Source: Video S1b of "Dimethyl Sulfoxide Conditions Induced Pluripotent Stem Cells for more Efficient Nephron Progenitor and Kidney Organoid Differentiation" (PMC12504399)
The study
The authors expose human induced pluripotent stem cells (hiPSCs) to a low dose of dimethyl sulfoxide (DMSO) for 24 h before starting kidney organoid differentiation, and test what this does to the stem cells and to later differentiation.

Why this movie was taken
It is part of a time-lapse comparison of colony shape across DMSO doses. The cells are LUMC-GFP+ hiPSCs, a line carrying an EF1-GFP construct, grown as flat colonies on Geltrex in mTeSR Plus medium, here with 1% DMSO. Green is GFP and marks the cells; it does not report a cell state. The supplement says "brightfield", but the frames show green fluorescence. Single panel, wide field. Images are stated as every 20 min over 24 h; the file has only 36 frames, so the real interval per frame is uncertain. No clock or scale bar is visible.

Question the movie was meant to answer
Do the number, outline and shape of the colonies change during the 24 h of treatment, and how?

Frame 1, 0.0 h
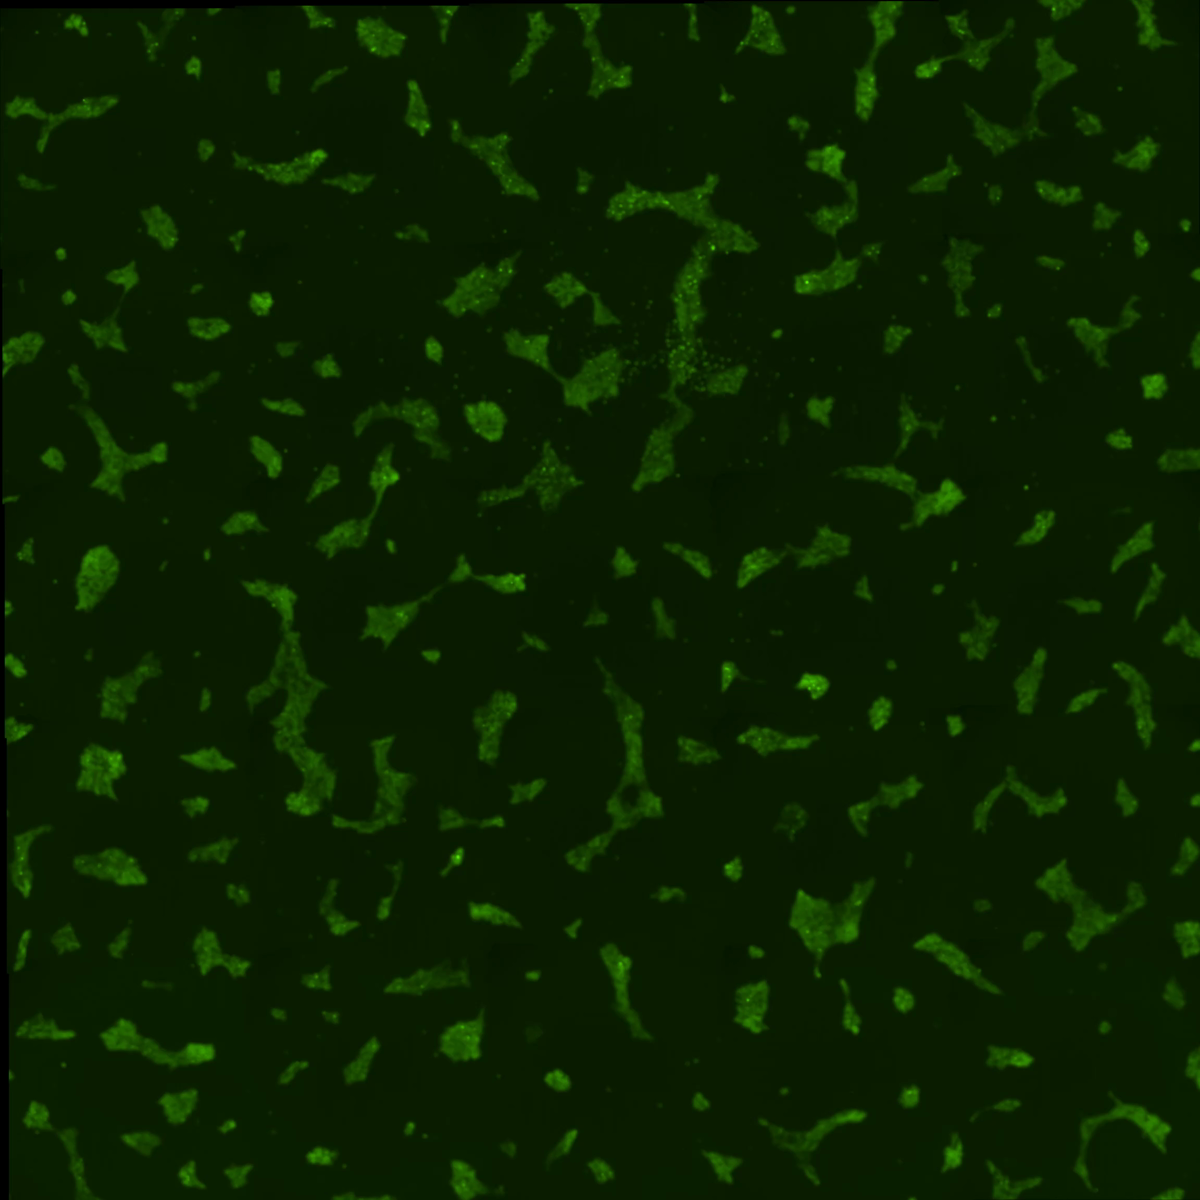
Human induced pluripotent stem cells grow as flat, epithelial-like colonies, and this field holds well over a hundred of them, lit by constitutive GFP that marks where cells are but not whether they remain pluripotent. In such cells, E-cadherin junctions bind neighbours together, integrins grip the laminin-rich Geltrex, and contractile actomyosin, often gathered into a cable along the colony edge, pulls the outline smooth. Colony shape therefore reflects a balance between cohesion and tension on one side and spreading and migration on the other, while division adds area. The experiment asks whether 1% DMSO, which can affect membranes, the cytoskeleton, the cell cycle and gene expression, shifts that balance within 24 h.

At the start, spreading and incomplete merging appear to dominate. Many colonies are elongated, angular or branched, with concave edges, and several pairs are joined by thin cellular bridges; one long colony encloses a small cell-free gap. Only a minority, mostly small, are compact and rounded. These shapes probably reflect clumps that attached, spread and met after passaging. Small bright specks scattered beside one large branched colony may be loose or dying cells. Wide cell-free areas leave room to expand, and this frame serves as the baseline rather than evidence of a DMSO effect.

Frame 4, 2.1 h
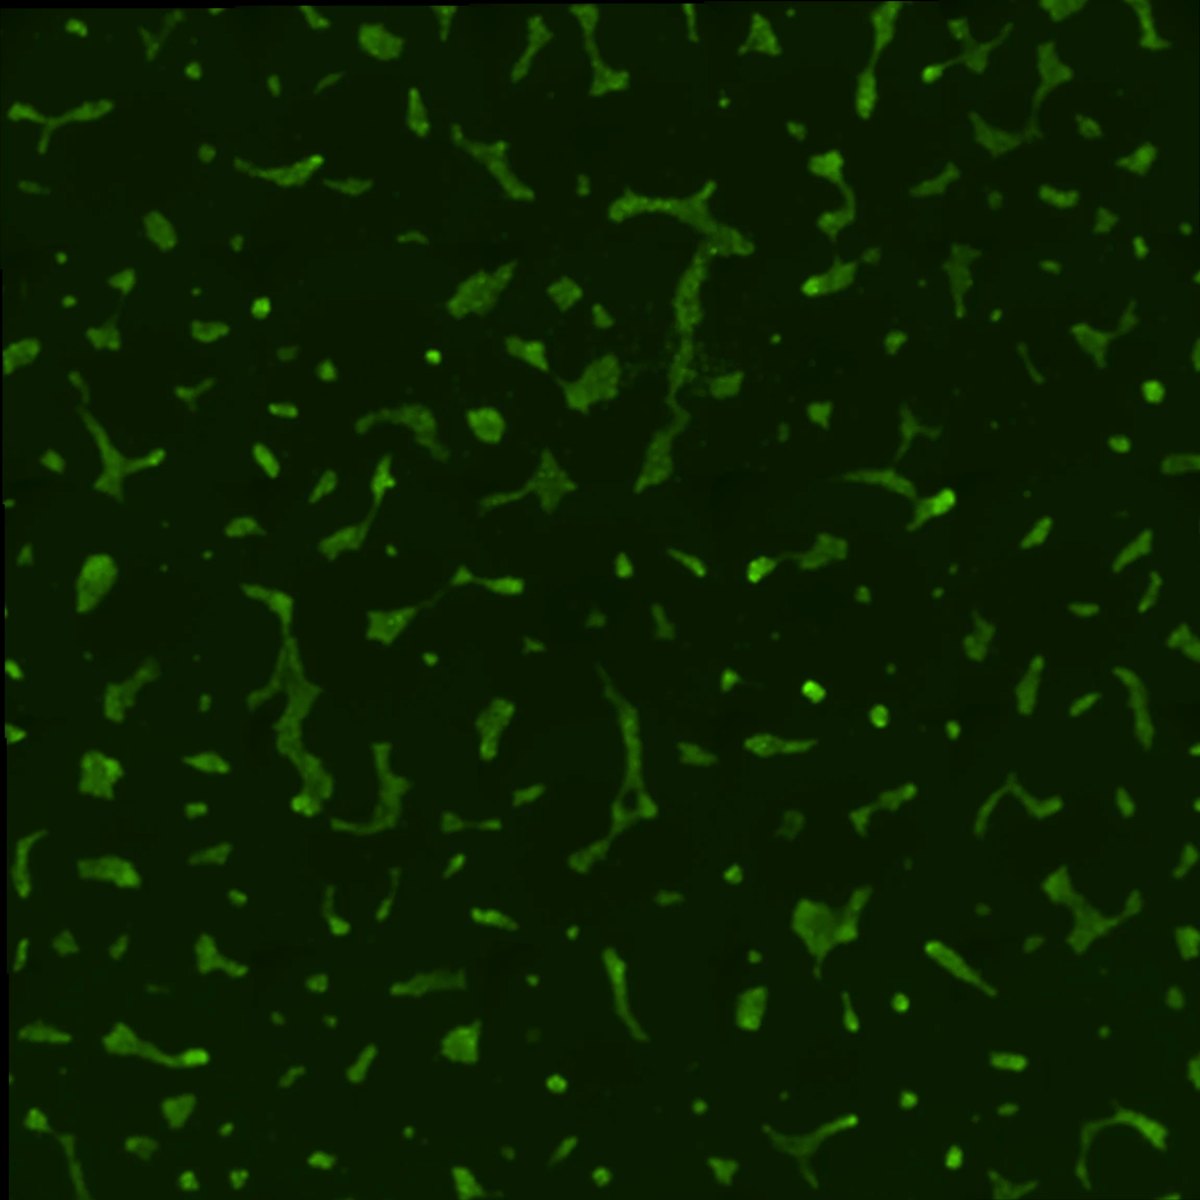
The colonies are pulling inward. Over these two hours contraction outweighs spreading and covered area falls by about 14%. Small and large colonies lose a similar fraction, but shape changes most in the small ones: several angular islands become compact and rounded, while long colonies draw some tips into thick, bright knobs. Because GFP only marks cells, this local brightening probably means that cells pack closer and stand taller, rather than a change of state. The speed favours actomyosin tension and cell-cell adhesion over growth by division, with partial loosening from Geltrex also possible.

Larger branched colonies keep their layout, including the enclosed gap, although many arms narrow. One small pair beside the largest colony loses its bridge by about 1.4 h and its halves draw apart, so tension can split colonies as well as smooth them. Softer focus from then on also blurs the specks, so their fading does not show that cells died or were cleared. Handling or medium change can explain only part of the contraction: over the same frames the untreated well loses about 4% of its covered area and the 2% DMSO well about 21%. That order by dose points to DMSO, with one field per dose.

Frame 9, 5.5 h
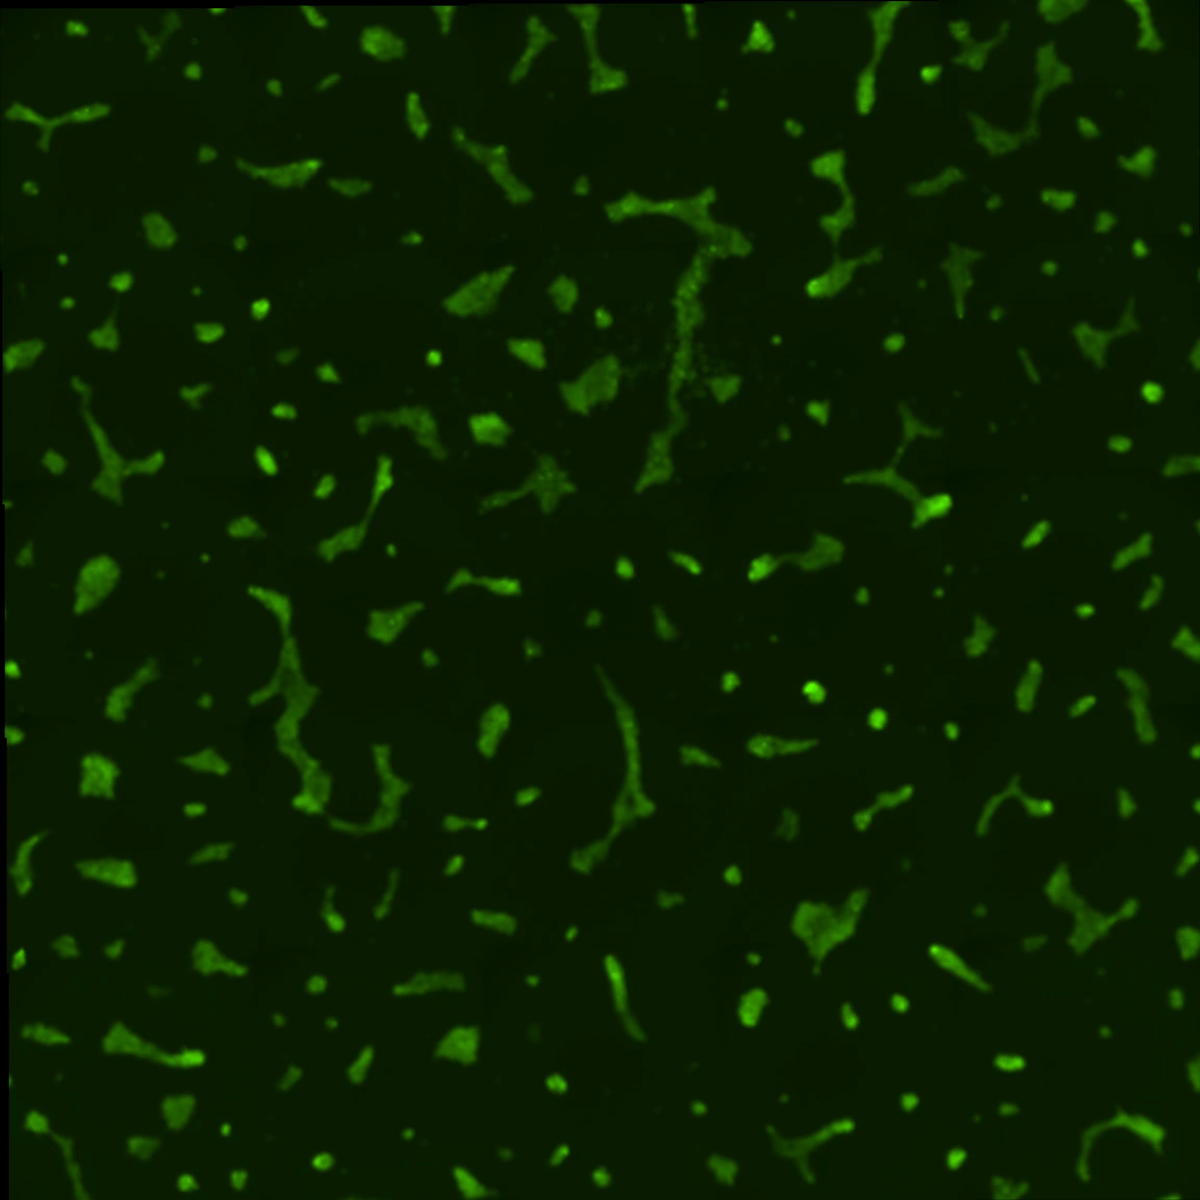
Rounding continues at a slower pace, and covered area reaches its lowest point near 3.4 h, about 15% below the start. The colonies now rearrange mainly where cells bridge or border gaps. Tension breaks weak links: the thin bridge between two mid-field colonies is lost by about 4.1 h and both ends draw back, while a small bright knob separates from its branched neighbour near the top edge by about 4.8 h. Each break adds a colony without any cell division.

Cohesion also closes spaces. The gap inside the long colony shrinks steadily until it is almost gone, probably through contraction around its rim, cells crawling inward, or both. In the upper right, the faint thread that has joined a curved colony to the one below since the start survives, and the lower colony now runs on into a small neighbour, so adhesion holds even while tension rises. Fusion and fission run together, and colony number alone would hide much of the remodelling.

The specks beside the largest colony remain, supporting the view that their earlier fading was optical. Over the same frames the untreated colonies regain about 11% in area and hardly round, while 2% DMSO colonies shrink further, so the pause in spreading here probably reflects the dose.

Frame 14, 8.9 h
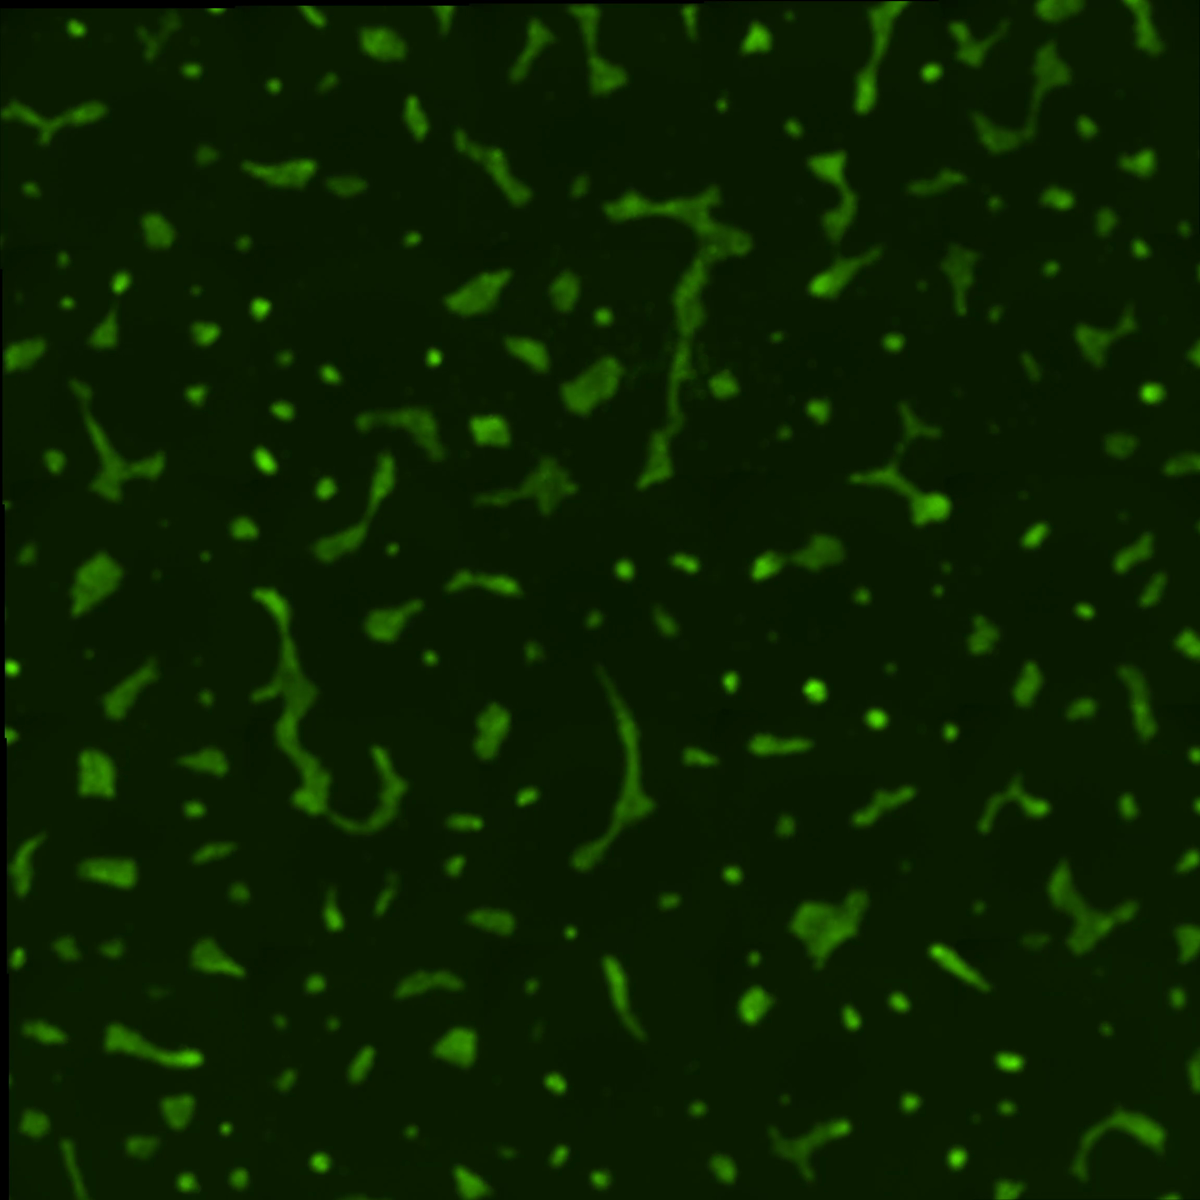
The colonies pass their point of greatest contraction and begin to spread again, even as their outlines keep rounding. Covered area rises by about 7% and total GFP by about 9%, so added cells or GFP per cell may contribute as well as flattening. Roughly a third of the small islands widen by more than a tenth and very few shrink. Near the right edge, a small, bright colony becomes dimmer and broader, probably because its cells flatten and re-grip the Geltrex.

Tension still trims thin links. In the lower-left corner, the strand joining a small colony to its elongated neighbour is lost by about 6.2 h; the freed colony then broadens and dims instead of rounding up, so release from the link seems to let it spread. A tiny dumbbell-shaped colony near the long left-hand one shortens into a rod, and a ragged island above the broad lower-right colony becomes compact by about 7.5 h.

The faint thread below the curved upper-right colony holds, and branches and several other thin bridges persist, consistent with firm anchorage. Softer focus exaggerates the smoothing of outlines. The 2% DMSO colonies are still at their most contracted here, so renewed spreading comes earlier at the lower dose.

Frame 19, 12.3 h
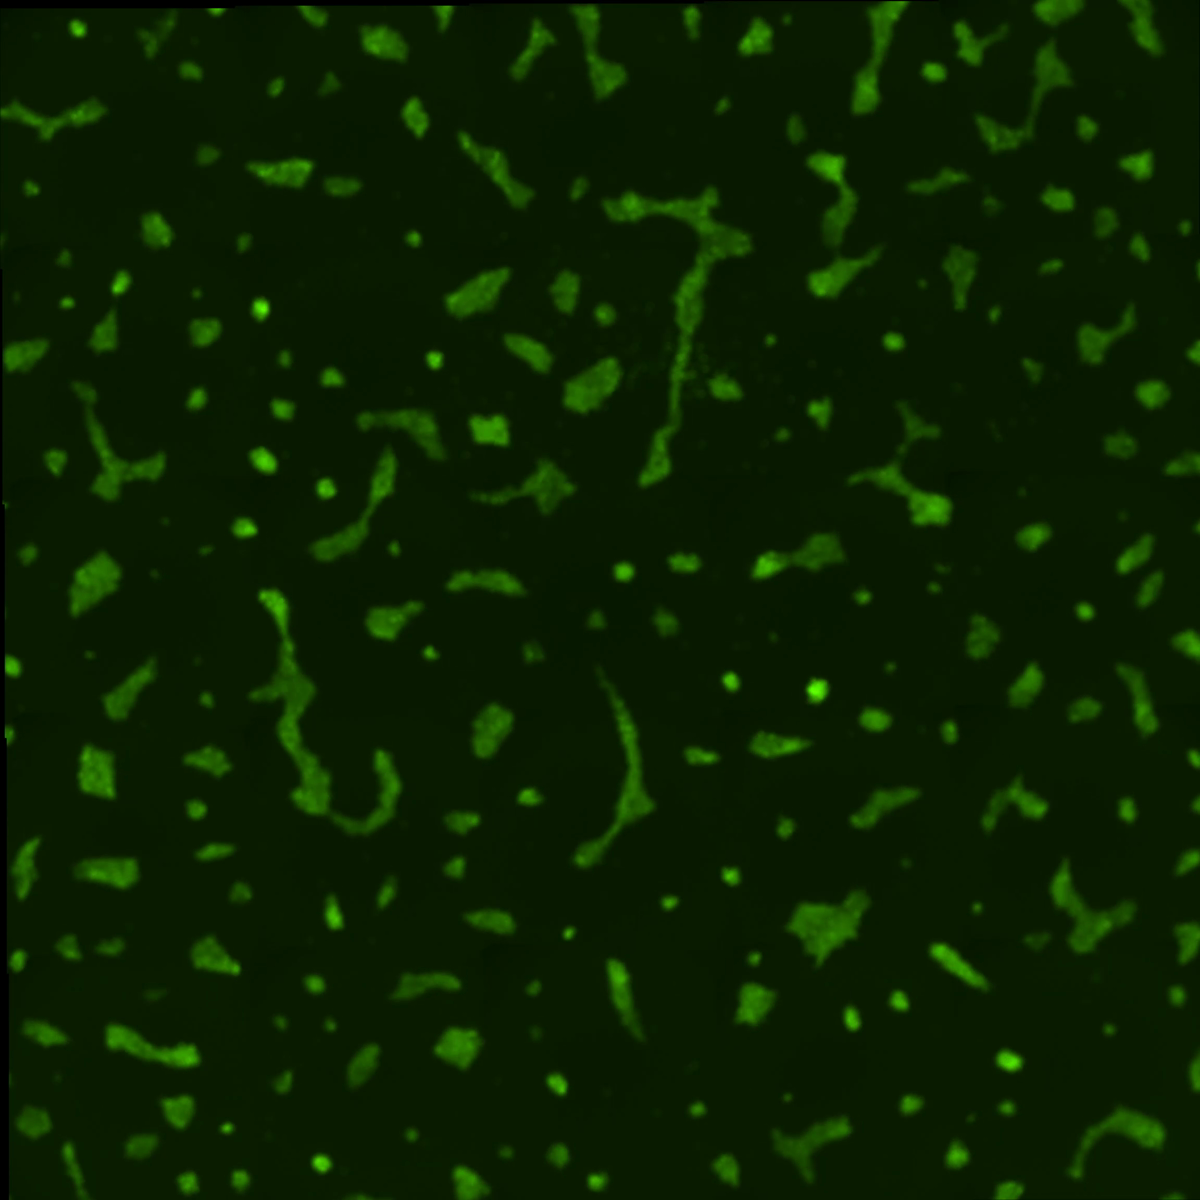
Spreading now outweighs rounding as more compact colonies flatten onto the Geltrex. The bright knob on the three-armed colony right of centre becomes broader and dimmer, a round island below it turns into a wider oval, and a small colony near the right edge dims and widens. Probably contractile tension eases while integrin adhesions and lamellipodia rebuild, so the same cells cover more surface. Sharper focus late in the interval adds texture, but would not by itself make compact colonies wider and dimmer.

Not all colonies follow: one bright round island just right of centre stays compact, and most small colonies change little. Large branched colonies and most bridges hold, including the strand in the long left-hand colony, so spreading remains uneven. Covered area rises by about 5% and returns close to its starting value, while total GFP gains about 7%, so growth by division may add to the widening, although individual cells cannot be resolved. This recovery suggests that the early contraction was largely reversible, with DMSO still present as far as we know. At the same point untreated colonies cover about a fifth more than at their start, whereas 2% DMSO colonies remain about 30% below it.

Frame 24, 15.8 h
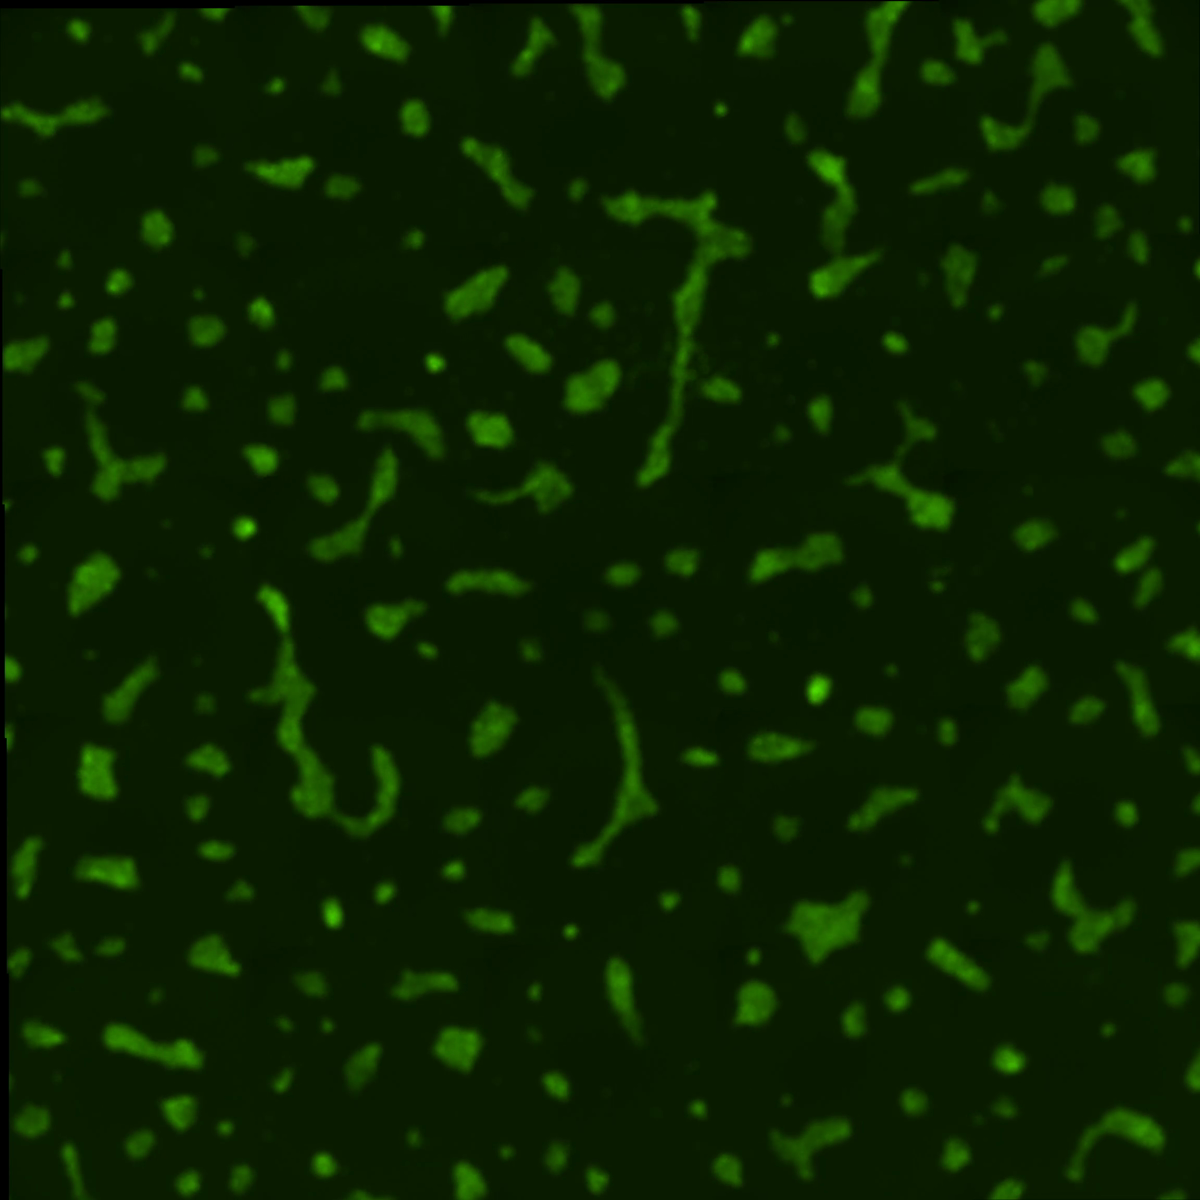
The spreading seen at 12.3 h now reaches most small islands: about six in ten widen by more than a tenth, the fastest phase of flattening so far. Several bright, round islands in the left half and near mid-field become broader, dimmer ovals, gradually and at different times. They stay broad at about 15.1 h, when focus is sharper, and large colonies barely dim, which argues against blur or bleaching as the main cause. Each mound probably lowers as its cells rebuild adhesions and crawl outward, spreading the same GFP over more area. Even the brightest island right of centre starts to give way, widening by about a fifth as its peak fades.

The two-lobed colony right of centre evens out: its bright end dims and its waist thickens, as if cells moved into the bridge. Tension still acts locally, since a tapered colony at upper left loses its thread to a bright neighbour by about 13.7 h, draws in its tip and rounds. A few islands, such as the one above the long left-hand colony, remain compact, so recovery is asynchronous. Large colonies keep their layout but also gain some area, so covered area now exceeds its starting value.

